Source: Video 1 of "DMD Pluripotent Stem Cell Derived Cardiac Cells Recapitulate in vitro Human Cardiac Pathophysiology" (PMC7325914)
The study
The authors put human pluripotent stem cells lacking full-length dystrophin (iPSC lines from DMD patients and a CRISPR/Cas9-edited embryonic stem cell line) through a cardiac differentiation protocol as 3D aggregates, embryoid bodies (EBs), and compare them with wild-type lines in molecular, calcium, electrical and mechanical tests.

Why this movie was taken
It accompanies the part that follows DMD EBs over time in culture, where cardiomyocyte death is assayed from troponin released into the medium. Two panels side by side, labelled 39 days (left) and 56 days (right), presumably days after the start of cardiac differentiation. The view appears to be transmitted light without fluorescent markers. Not stated: which DMD line is shown, whether both panels show the same EB, the frame interval, whether playback is real time, and the scale. No wild-type panel is labelled.

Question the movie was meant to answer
Is there contractile activity in DMD EBs at each of these two ages, and does it differ between them?

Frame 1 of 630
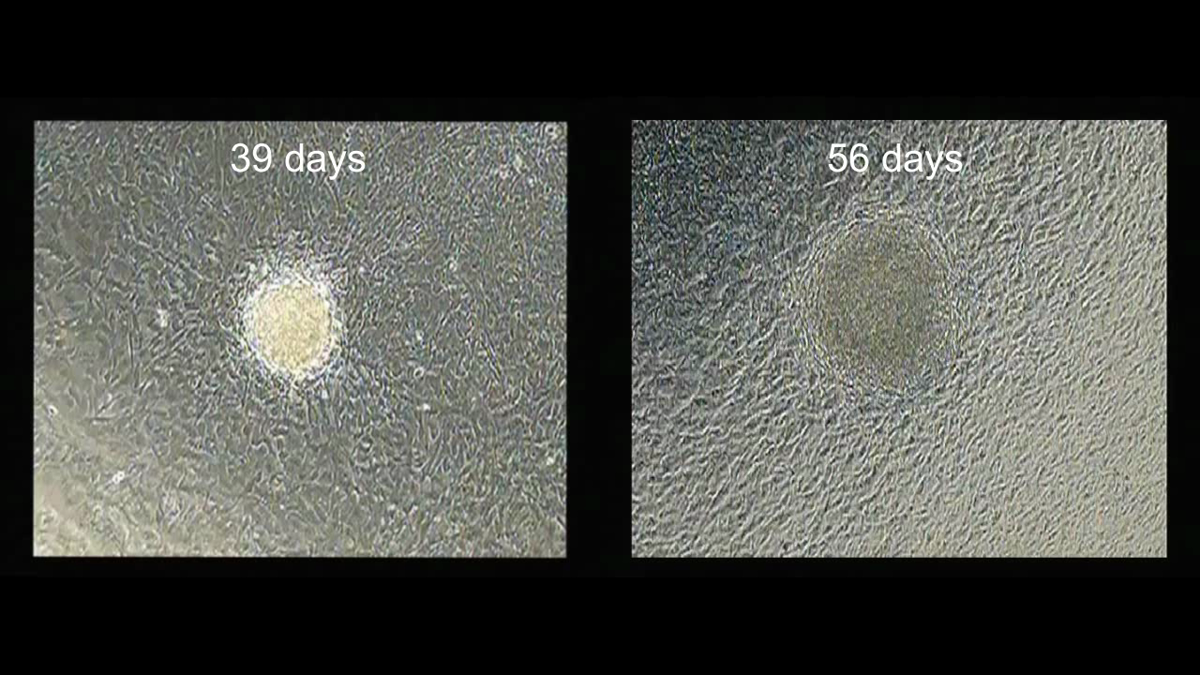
Each embryoid body (EB) is a dense 3D aggregate that should hold cardiomyocytes among other cell types, attached to a layer of cells spread over the dish. In stem-cell-derived heart muscle generally, immature cardiomyocytes depolarise spontaneously and gap junctions pass the signal on. Calcium entering through L-type channels triggers more release from internal stores, and calcium bound to troponin lets myosin pull on actin, so coupled cells twitch together. Dystrophin normally ties cortical actin through the dystroglycan complex to laminin outside, spreading that load across the membrane. Without the full-length protein, membranes tear and leak calcium more easily, and dying cells release troponin. The movie asks whether these mutant EBs still beat at 39 and 56 days.

At 39 days, the EB is a compact mound ringed by crowded cells, with elongated, spindle-like cells spread around it, probably fibroblast-like or other non-muscle cells. At 56 days, the EB is rounded with a distinct rim, set in a continuous cell sheet. Both remain intact and attached, but shape cannot show whether their cardiomyocytes are alive or excitable. Illumination differs and scale is unstated, so neither brightness nor apparent size measures growth or death. One frame cannot reveal beating; rhythmic tissue displacement would.

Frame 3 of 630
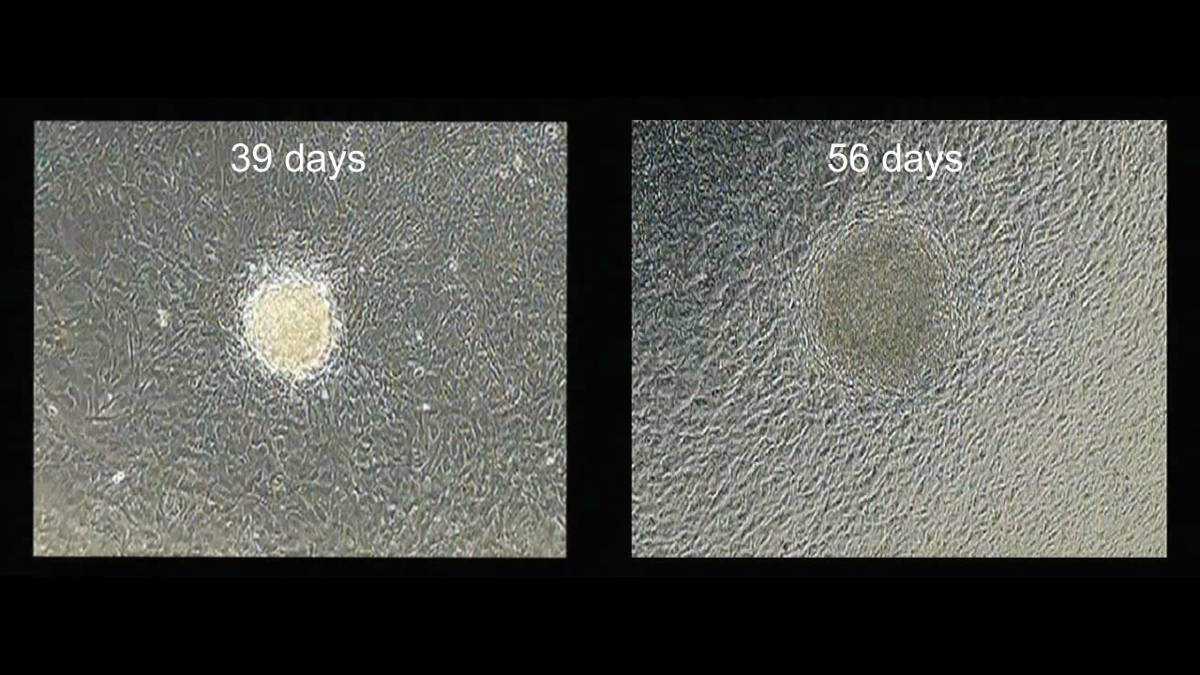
The 39-day EB is probably relaxing from a contraction that began before the recording did. Between these two frames its dense centre brightens slightly and spreads outward, mainly along one flank, while the small rounded cells farther out in the layer keep their places. That is what cross-bridge detachment would look like: calcium is pumped back into the sarcoplasmic reticulum by SERCA or expelled by the sodium-calcium exchanger, troponin-tropomyosin again blocks myosin from actin, and the compressed tissue springs back. The displacement is very small, below one percent of the mound's radius, and light is also changing near the edge of that culture, so the call needs a full beat with the same pattern to support it.

At 56 days, the rim and the sheet around it are unchanged. This does not show that the EB has stopped beating, because stem-cell-derived cardiomyocytes spend much of each cycle relaxed, and resting, uncoupled and dead cells would all look the same here.

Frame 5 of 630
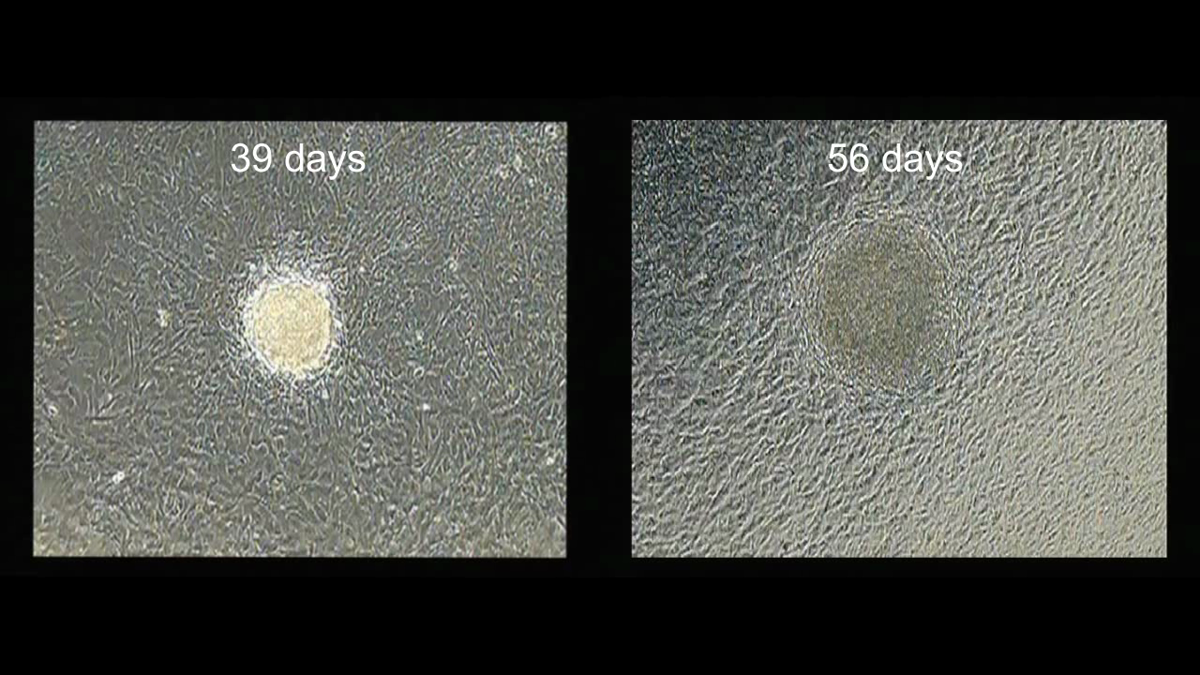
The 39-day EB probably continues to relax: its centre brightens a little more and the flank that had been drawn in spreads back toward its neighbours, while the spindle-like cells beyond the crowded margin keep their positions. The movement is hard to see by eye and confined to the mound, so whatever force the cardiomyocytes were making has been absorbed by the tissue packed around them, perhaps by non-muscle cells and matrix, rather than passed to the wider layer.

At 56 days, the rim and the sheet around it hold still. A synchronous twitch strong enough to deform that EB would probably tug on the attached cells at its border, so no such pull is under way. Weaker shortening deep in the aggregate could go unseen, because the dense tissue hides its interior. Its stillness still fits a pause between beats as well as lost contractility.

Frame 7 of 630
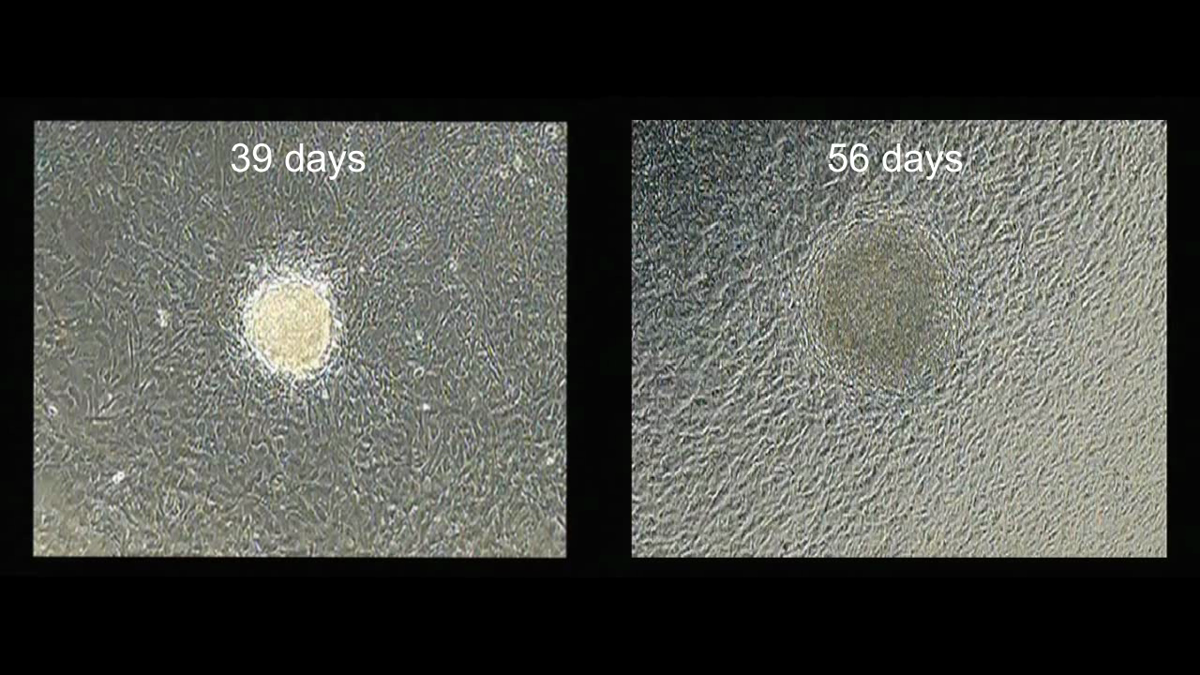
The 39-day EB has almost finished relaxing. The outward spreading of its flank nearly stops over this interval, and the spindle-like cells and the small rounded pair out in the surrounding layer stay in register with its border. The recoil has slowed as expected once most cross-bridges have detached and the elastic tissue is close to its resting length.

At 56 days, the rim and adjoining sheet hold their shape, with neither an inward pull nor a recoil. Any cardiomyocytes there are in a mechanically quiet phase, or shortening too weakly or too out of step to move the whole aggregate. The frames cannot separate those possibilities from loss of contractility or cell death, and one probable relaxation at 39 days is not enough to call a difference between the ages.

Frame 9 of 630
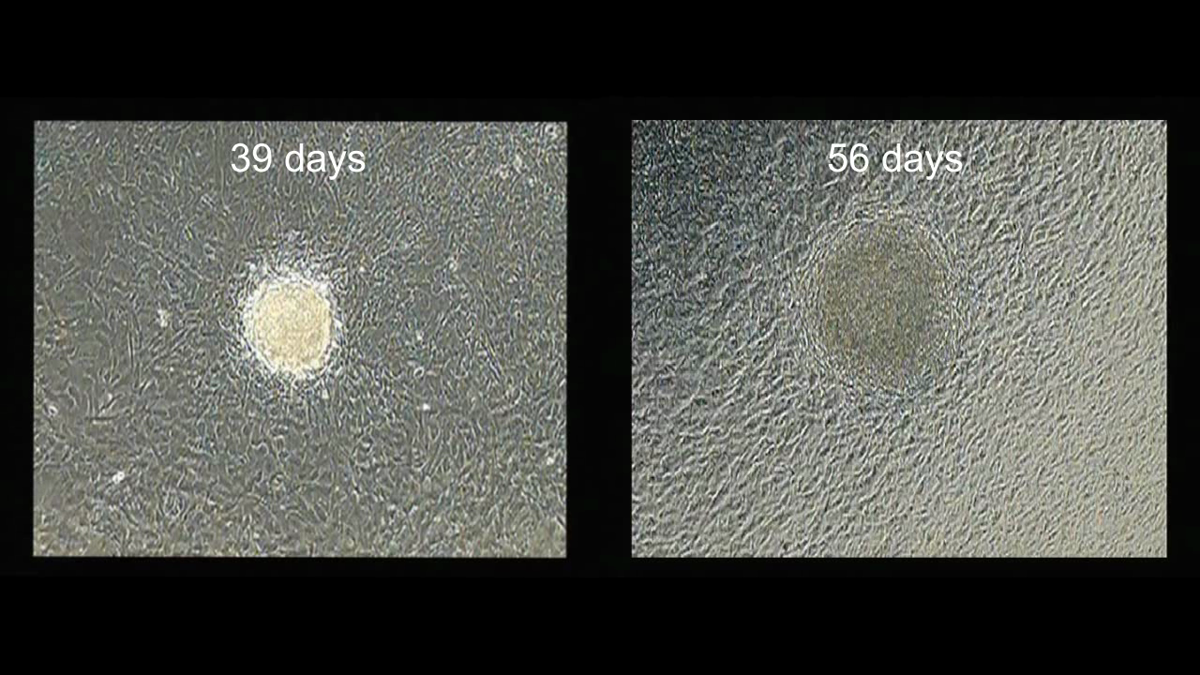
Both EBs are now mechanically quiet at the level of the whole aggregate. At 39 days, the mound settles to its resting outline, with only a trace of spreading left along the same flank, and the spindle-like cells and the rounded pair farther out stay in place. At 56 days, the rim and surrounding sheet are unchanged.

For the 39-day EB this is probably diastole, the interval in which the membrane of its pacemaker cells drifts back toward threshold while calcium stores refill. For the 56-day EB nothing has yet shown that its cardiomyocytes contract at all: slow or irregular pacemaking could produce such a pause, as could cell loss or failed coupling.

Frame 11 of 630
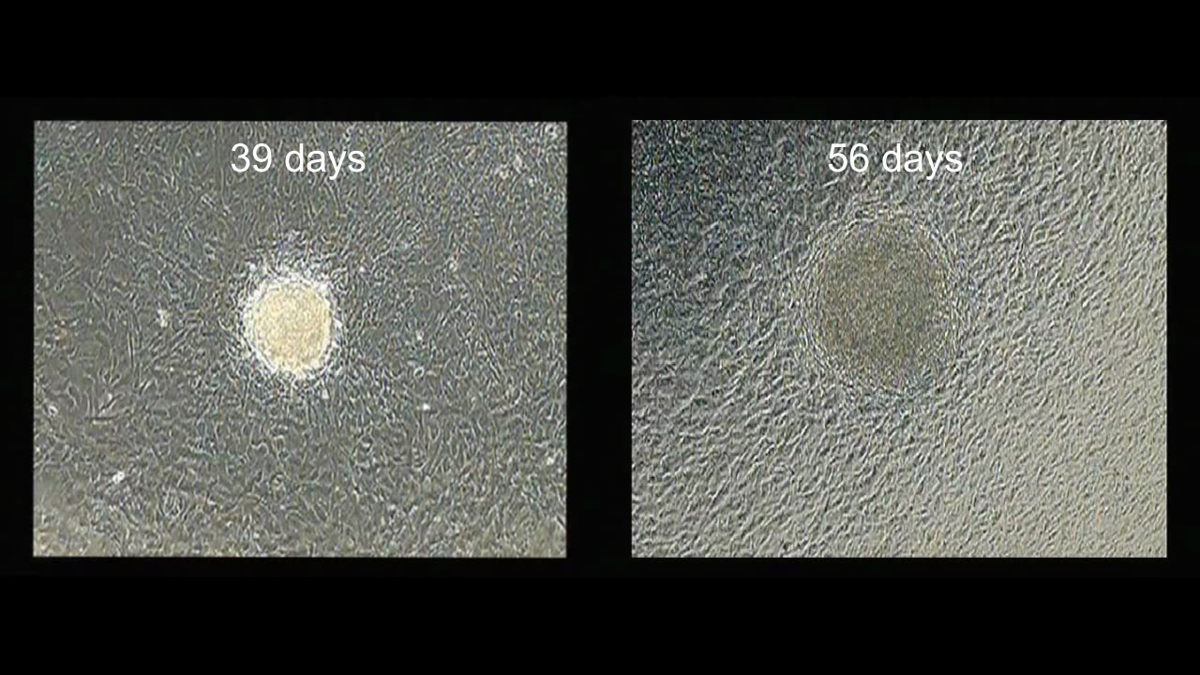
Neither EB visibly contracts over this interval. At 39 days, the spindle-like cells and the rounded pair keep their spacing from each other and from the mound's edge, so no measurable force is reaching the surrounding layer. At 56 days, the rim and adjoining sheet are also still. The largest differences are faint texture changes in the 39-day layer, well away from the mound, with no shared direction as a pull from the EB should have.

The elongated cells also do not visibly migrate, which is expected if the interval is short, since fibroblast-like cells generally crawl over minutes to hours whereas a cardiac twitch takes a fraction of a second to about a second. Their stillness therefore says nothing about their health. The 39-day cardiomyocytes are probably between beats; whether those at 56 days are resting or no longer contracting remains open.

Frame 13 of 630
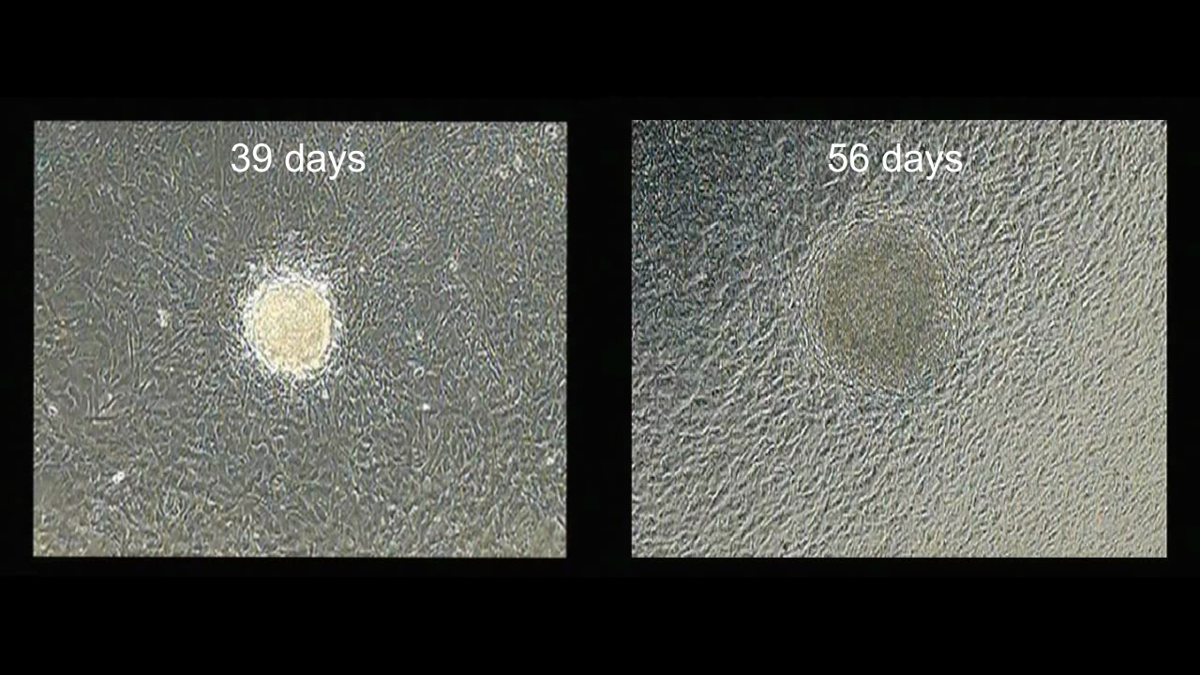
Both EBs remain mechanically quiet over this interval. At 39 days, the elongated cells stretching toward the mound, the small rounded pair and the neighbouring border all keep their relative positions, with no shared inward shift or recoil. Slight differences in the mound's bright edge are within compression noise. At 56 days, the EB's rim and the attached sheet also stay put.

Any cardiomyocytes here are not delivering a coordinated pull strong enough to deform the aggregate or its attachments. That says little about their electrical state: in cardiac muscle generally, a membrane can depolarise, or calcium rise locally, without visible shortening of the whole tissue. The quiet stretch covers only a small part of the movie and its real duration is unknown. A pause between beats is the likelier reading at 39 days, where the mound seemed to be relaxing as the movie began; at 56 days, lost contractility is just as plausible.

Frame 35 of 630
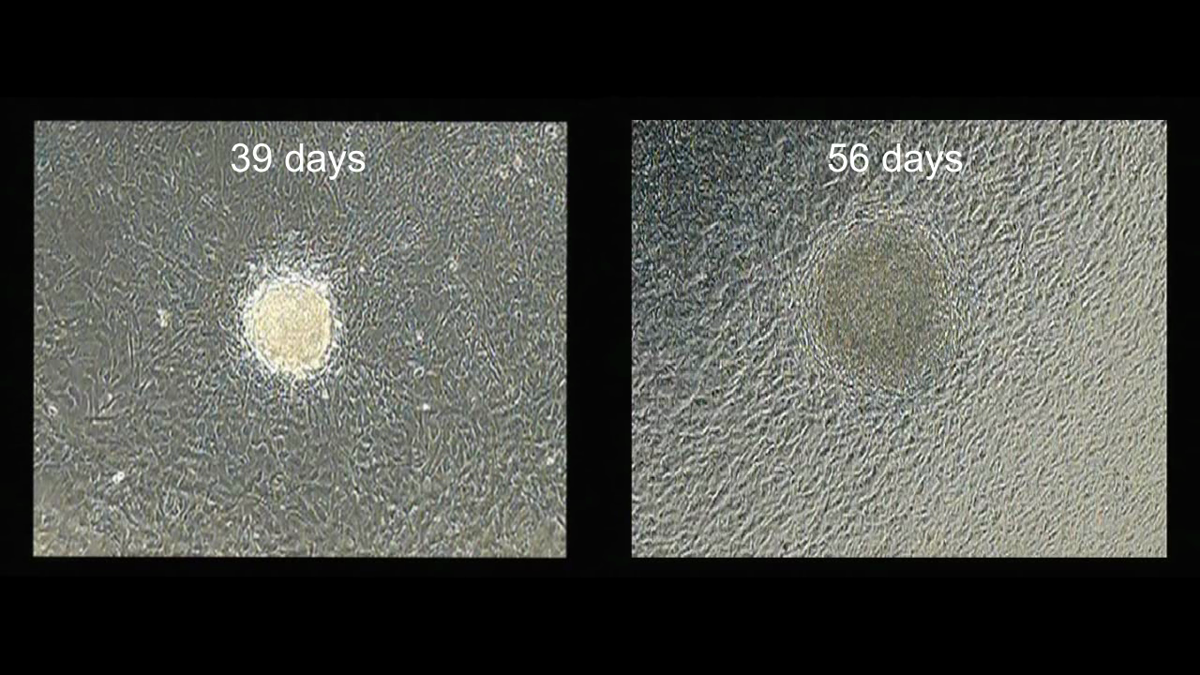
Neither EB makes a coordinated contraction over this longer stretch. At 39 days, the mound's border, the spindle-like cells beside it and the rounded pair farther out stay in register throughout, with no inward pull followed by recoil. At 56 days, the rim and the attached sheet hold their shape too, and the grainy changes inside the EB look like compression noise rather than shortening tissue.

If playback is real time at an ordinary video rate, the stretch lasts a little under a second, long enough to reveal a fast rhythm but not a slow one. Stem-cell-derived cardiomyocytes often beat about once a second or slower, so the pacemaker cells could still be drifting toward threshold. Rapid, strong beating now looks unlikely at either age. Slow beating fits the 39-day EB best; at 56 days, slow beating, weak or uncoupled shortening, and lost contractility all remain possible.

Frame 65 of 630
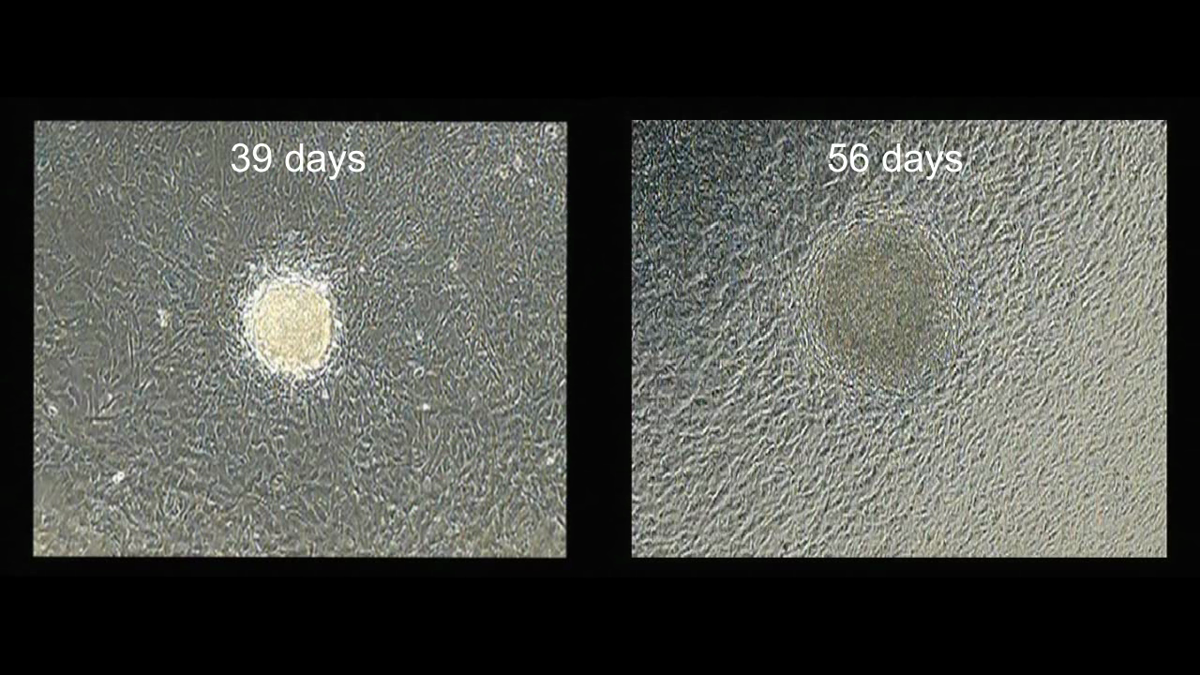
Neither EB makes a coordinated contraction over this stretch. At 39 days, the mound's border stays in register with the spindle-like cells around it. At 56 days, the cells curving around the rim and those in the adjoining sheet keep their spacing, and the grainy changes there are video noise with no shared direction.

If playback is real time at about 25 to 30 frames per second, the quiet now spans about two seconds. A whole-EB twitch, usually lasting several tenths of a second, should have shown up, so strong, regular beating at about once a second is unlikely at either age. Slower pacemaking or pauses between bursts of beats remain possible, and slow firing has been reported in other dystrophin-mutant cultures: iPSC-derived cardiomyocytes from two DMD patients fired at about 18 to 22 beats per minute against 47 in controls [PMC6378185]. At 56 days, cardiomyocytes could also be firing without moving the aggregate, because too few survive, coupling is poor or non-muscle tissue resists them.

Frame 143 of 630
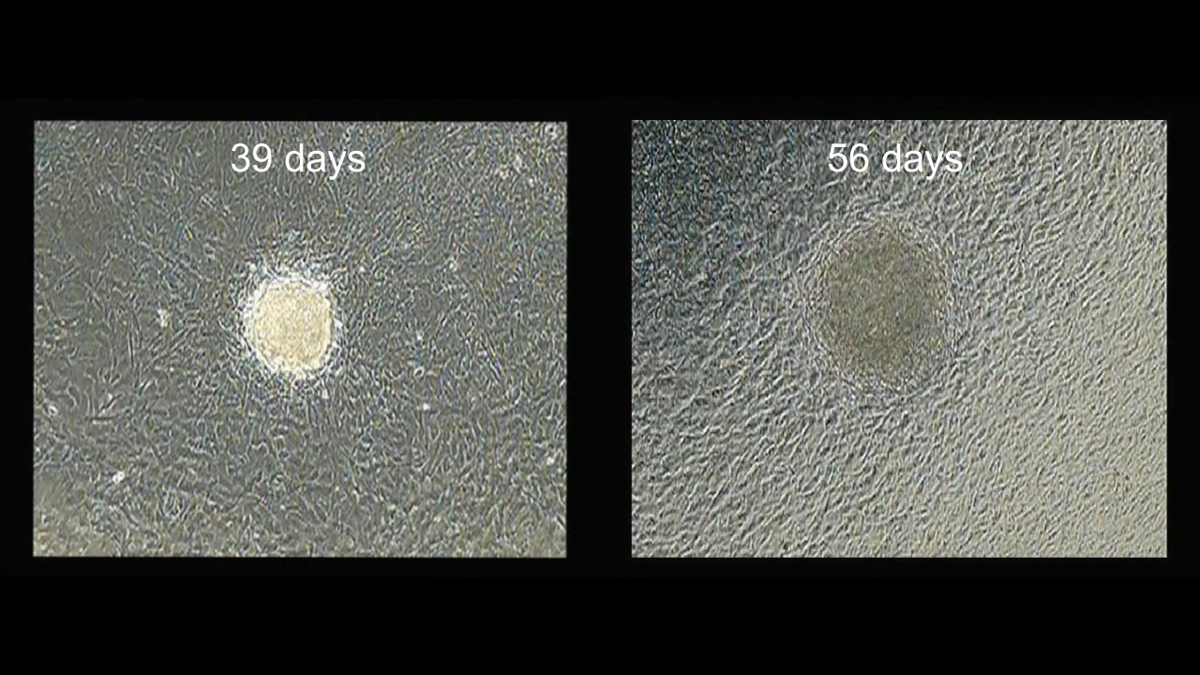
The 56-day EB contracts here, for the first time in the movie. It holds its shape for almost the whole interval, then within the last five or so frames its dense core darkens and its whole margin draws inward, about two tenths of a second if playback is real time. That is far too fast for growth or migration and is the speed of a cardiac twitch. Enough surviving, coupled cardiomyocytes fire together for calcium-activated cross-bridges to squeeze the aggregate, and the thicker tissue passes less light. The ridged cells of the sheet next to the rim are drawn toward the EB too, so it is mechanically joined to them, while the most distant sheet stays in place. This graded, inward pull from all sides excludes a focus shift or a movement of the dish.

The roughly four to five seconds of quiet beforehand was therefore a long pause, not lost contractility. The 39-day EB still shows no pull or recoil and remains at rest.

